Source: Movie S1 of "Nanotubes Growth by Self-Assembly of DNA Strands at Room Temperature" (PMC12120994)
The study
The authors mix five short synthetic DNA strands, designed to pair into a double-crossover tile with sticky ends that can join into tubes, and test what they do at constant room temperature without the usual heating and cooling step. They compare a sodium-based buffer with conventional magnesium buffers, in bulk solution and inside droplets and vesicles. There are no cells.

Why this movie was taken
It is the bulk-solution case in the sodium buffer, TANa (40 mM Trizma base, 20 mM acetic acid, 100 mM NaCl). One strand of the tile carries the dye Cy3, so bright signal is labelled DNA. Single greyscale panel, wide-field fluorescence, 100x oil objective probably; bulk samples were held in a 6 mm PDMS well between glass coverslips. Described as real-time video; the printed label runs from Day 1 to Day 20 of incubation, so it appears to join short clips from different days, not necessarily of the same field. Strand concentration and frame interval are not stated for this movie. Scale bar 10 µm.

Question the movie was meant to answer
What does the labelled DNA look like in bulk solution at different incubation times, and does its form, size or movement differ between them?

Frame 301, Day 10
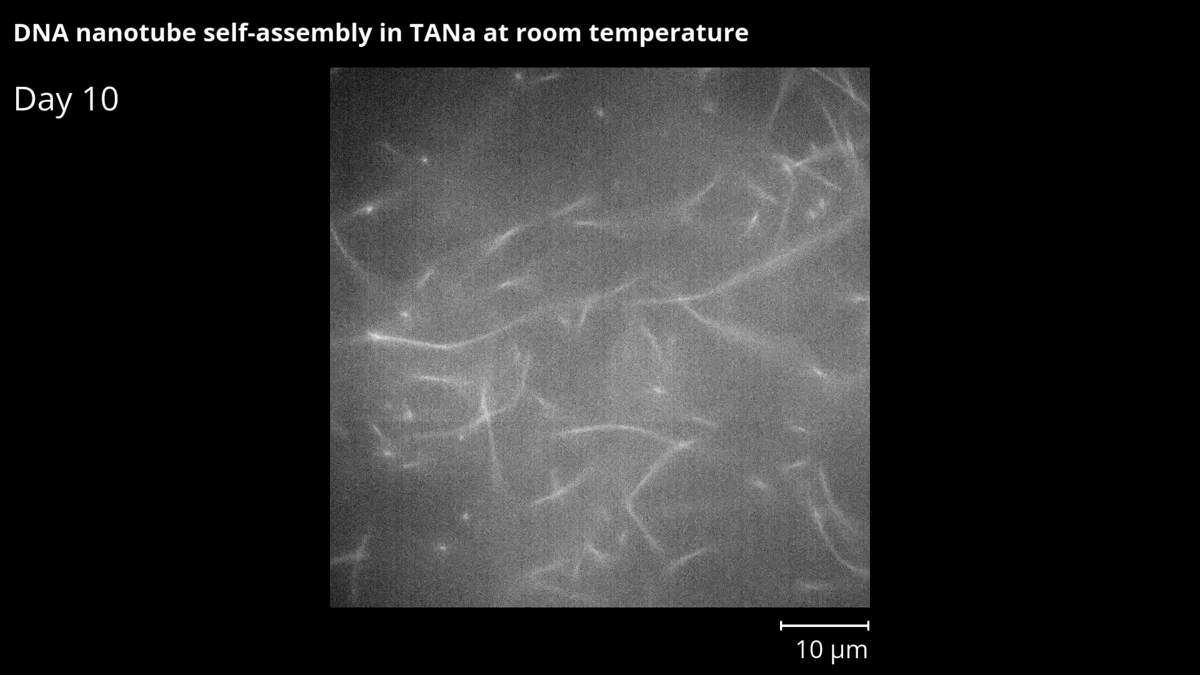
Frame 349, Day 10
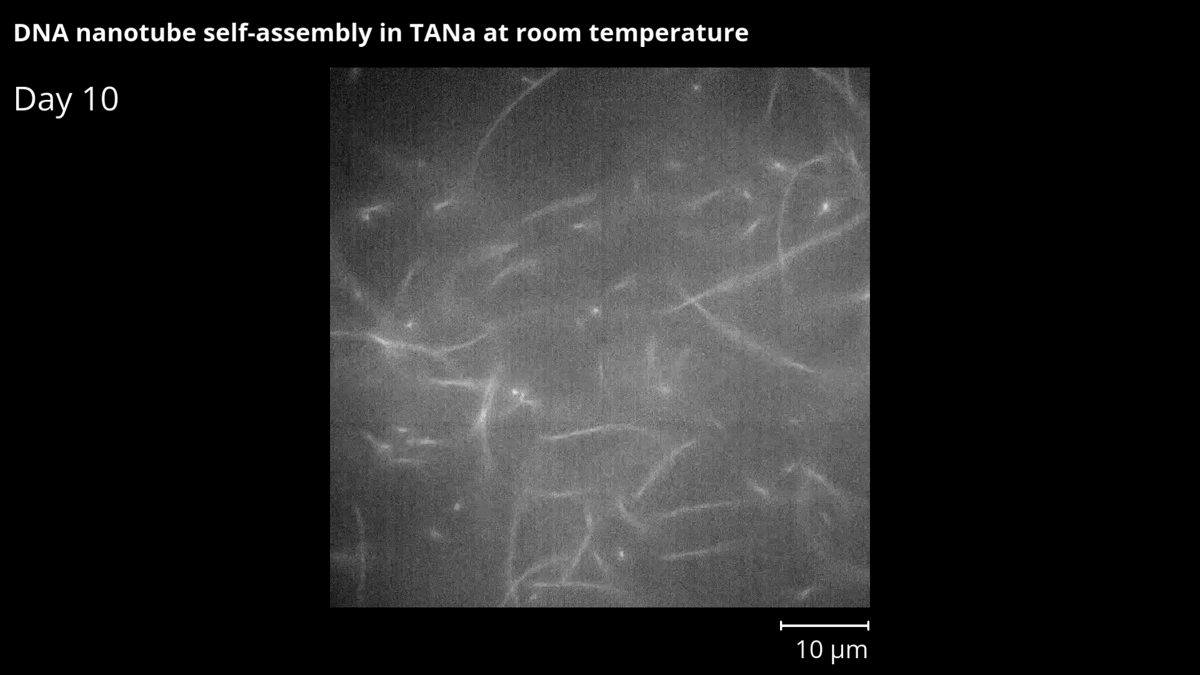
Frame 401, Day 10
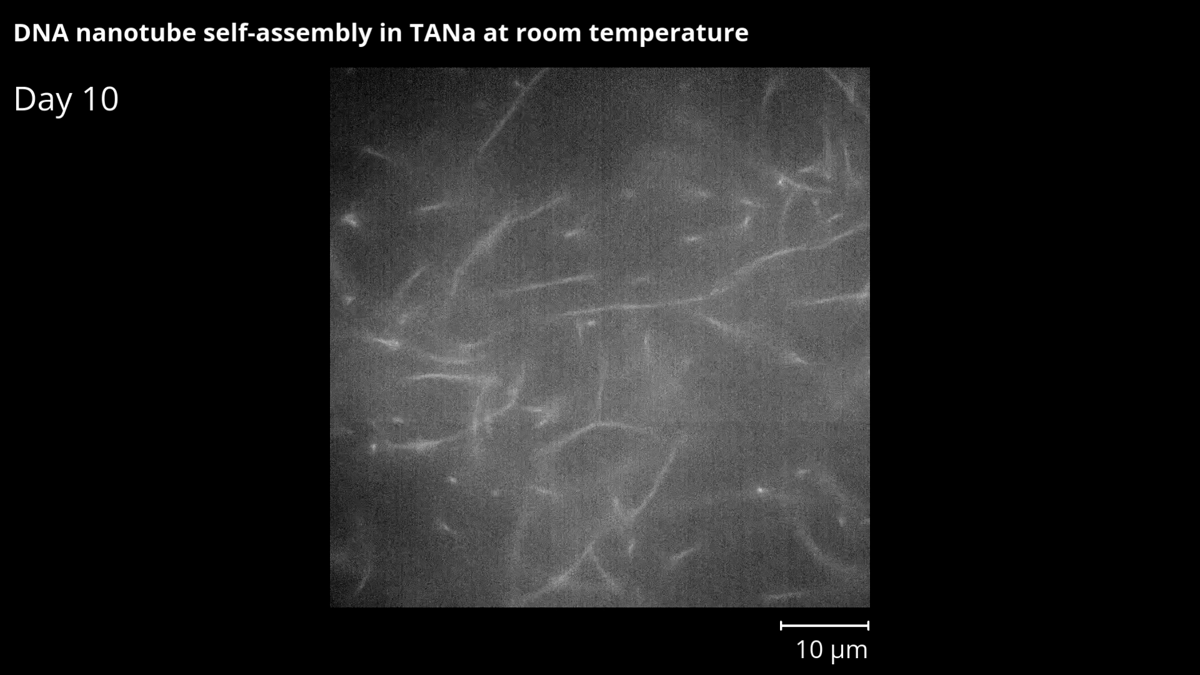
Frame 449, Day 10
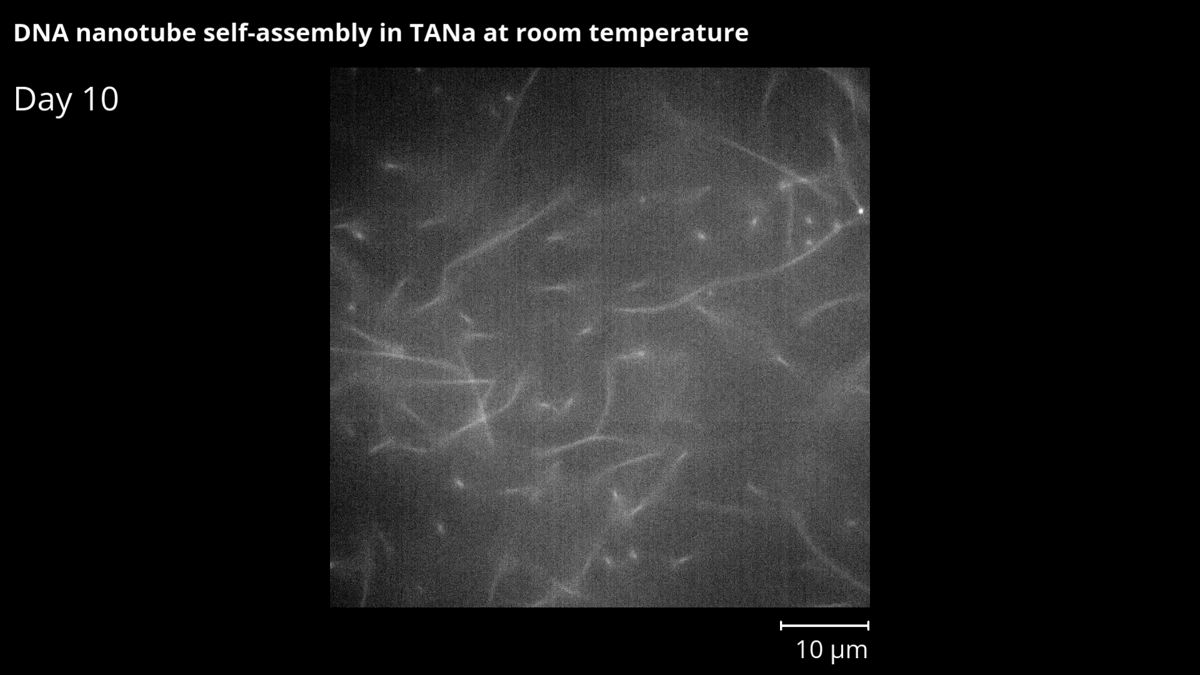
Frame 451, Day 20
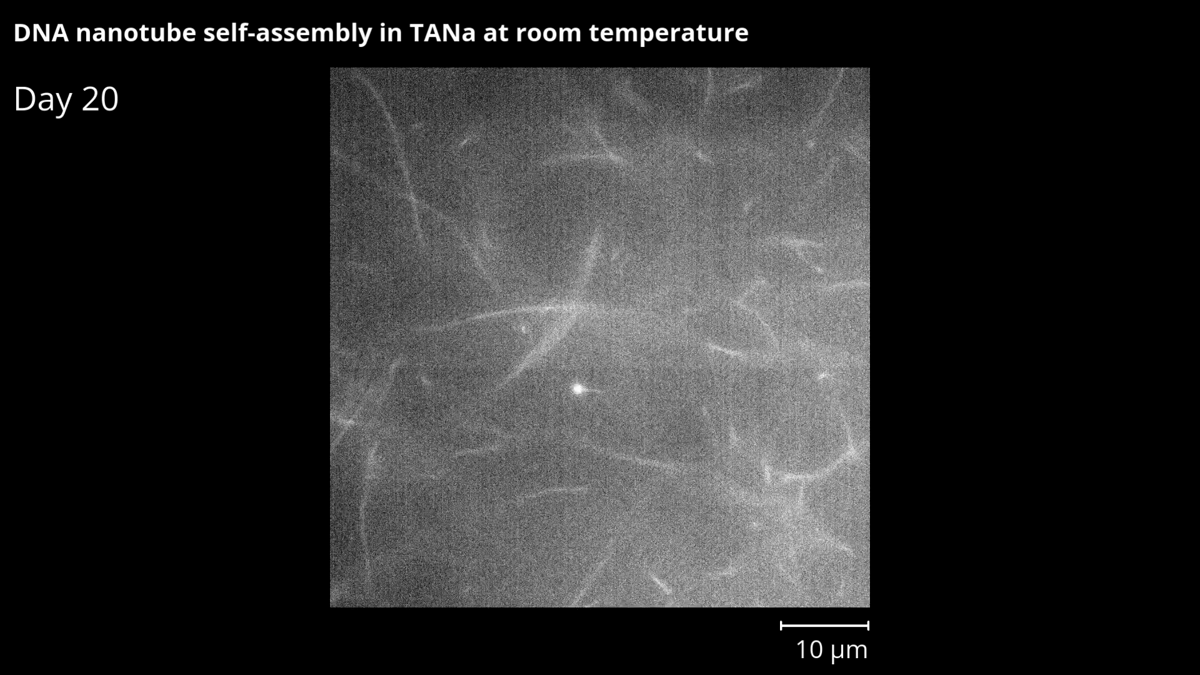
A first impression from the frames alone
Late rise in total tube length that end-to-end joining alone cannot supply. Frames and notes: Days 1 and 3 look alike. Day 10 has about twice as many pieces in focus. Day 20 has more long paths and fewer short rods, with about twice the Day 10 in-focus length once noise is matched. Established: end-to-end joining conserves total tube length, so it can explain fewer short pieces but not more total length. Inference: DNA may still be entering tubes after Day 10, perhaps from mispaired strands or small complexes that rearrange slowly in sodium. Settling, field choice or sampling depth could give the same result, so this is a lead and not a measured rate.

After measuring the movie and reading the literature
Late doubling of DNA tube length is noise
The apparent doubling of visible DNA-tube length between day 10 and day 20 largely disappears once the grainier day-20 clip is compared at similar noise, so this movie (one field per day) gives no evidence that new DNA entered tubes after day 10.

What cannot be tested comes first. The movie shows one field of about 60 um per day, with no z-stack, raw intensity or free-DNA measurement. It cannot show how much DNA was in tubes in the sample. I can only ask whether the Day 20 field holds twice the in-focus tube length of the Day 10 field.

Tubes can lengthen by joining end to end, which adds no polymer, or by adding tiles, which does. The first reader saw about a doubling from Day 10 to Day 20 and inferred that DNA might still be entering tubes.

I could reproduce the doubling only by ignoring noise. Day 20 is about 1.5 to 1.8 times noisier relative to its brightness, and a fixed threshold gives 1.8 to 2.5 times more length, but inverted images rise at least as much. Noise added to Day 10 frames alone lifts them past Day 20. Averaging four Day 20 images cuts its reading from 1102 to 468 um, against 515 um for single Day 10 images of similar noise. Across ridge tracing, line tracing and averaging, 0 of 20 comparisons reach 1.5; they span 0.64 to 1.27, 12 below 1 and 8 above. Overlaying a rotated frame, a true doubling, reads as 1.50 to 2.05 times on these days.

Some results go the other way. Length in pieces over 8 um is about 1.2 times greater on Day 20 in several settings, and averaging blurs moving tubes. A rise of perhaps 1.3 times is therefore not excluded.

The rest of the note mostly stands. Days 1 and 3 are alike, and Day 10 has twice the pieces and 2.4 times the length. Day 20 has fewer pieces by one tracer (54 to 37) but hardly by the other (66 to 64). Long paths are visible by eye, yet the longest traced path depends on normalisation. Joining, chance choice of field and depth all remain untested causes; quadrants of one field differ up to threefold.

The source paper plots mean length and length shares to day 10 and proposes joining with a fixed strand amount. It quantifies neither total polymer nor Day 20 lengths. Slow completion of another tile structure in the same sodium buffer is published (PMC10656289), as are tile addition, joining and scission of such tubes (PMC5645730). No other movie can test the point.

Conclusion: the late doubling is a detection artefact in these two fields. Late recruitment of DNA is unproven, not disproved.

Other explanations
1. DNA still entering tubes after day 10 (first reader). For: the authors suggest correct tiles may be scarce early in sodium; another tile structure completes slowly in the same buffer; some settings allow ~1.3x. Against: no doubling in 0 of 20 matched comparisons, with a doubling detectable. Polymer mass and free DNA untested. 0.08.
2. Field choice, settling or focal depth, for the small Day 10/Day 20 differences. For: one field per day; quadrants within one field differ up to threefold (Day 20: 157, 52, 142, 55 um). Against: none measured; no z-stack. 0.5.
3. End-joining at constant total length between days 10 and 20. For: pieces fall 54 to 37; authors propose joining. Against: the fall nearly vanishes with the ridge filter at higher noise (66 vs 64), longest path depends on normalisation; I scored no joining events. 0.35.
4. For the Day 3 to Day 10 rise only: real assembly (0.4) or field/depth/concentration difference (0.5). For both: 2.4x length and twice the pieces. One field each, concentration unstated.

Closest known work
PMC12120994 (source, opened): nearest; same tubes and buffer, shift to longer tubes up to day 10 with joining proposed; no total length and no day-20 length.
PMC10656289 (opened, passages): same buffer at 25 C; the fraction of completed single-stranded-tile rectangles 'increased slowly but substantially with time' by AFM with a matching gel band; finite object, not tubes.
PMC5645730 (opened, passages): DX tile nanotubes by TIRF; growth set by free tile, with joining and scission observed; annealed seeds, minutes.
PMC12895221 (opened, passages): related five-strand tube in DMEM at 37 C overnight; no total-length series in the passages read.
Left as new: nothing established here.

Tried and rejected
Fixed contrast threshold without noise matching (inverted-image ridges rise as much). Line-filter threshold 5.5 (false ridges equal real ones). First statistics used a wrong crop and were redone. One ridge script failed and one returned nothing. Synthetic noise was somewhat smoother than the measured noise (neighbour correlation 0.21-0.25), hence the added test with no synthetic noise. Absolute brightness and background dye not used because display stretch and black level differ between clips. One literature search was mostly off-topic.

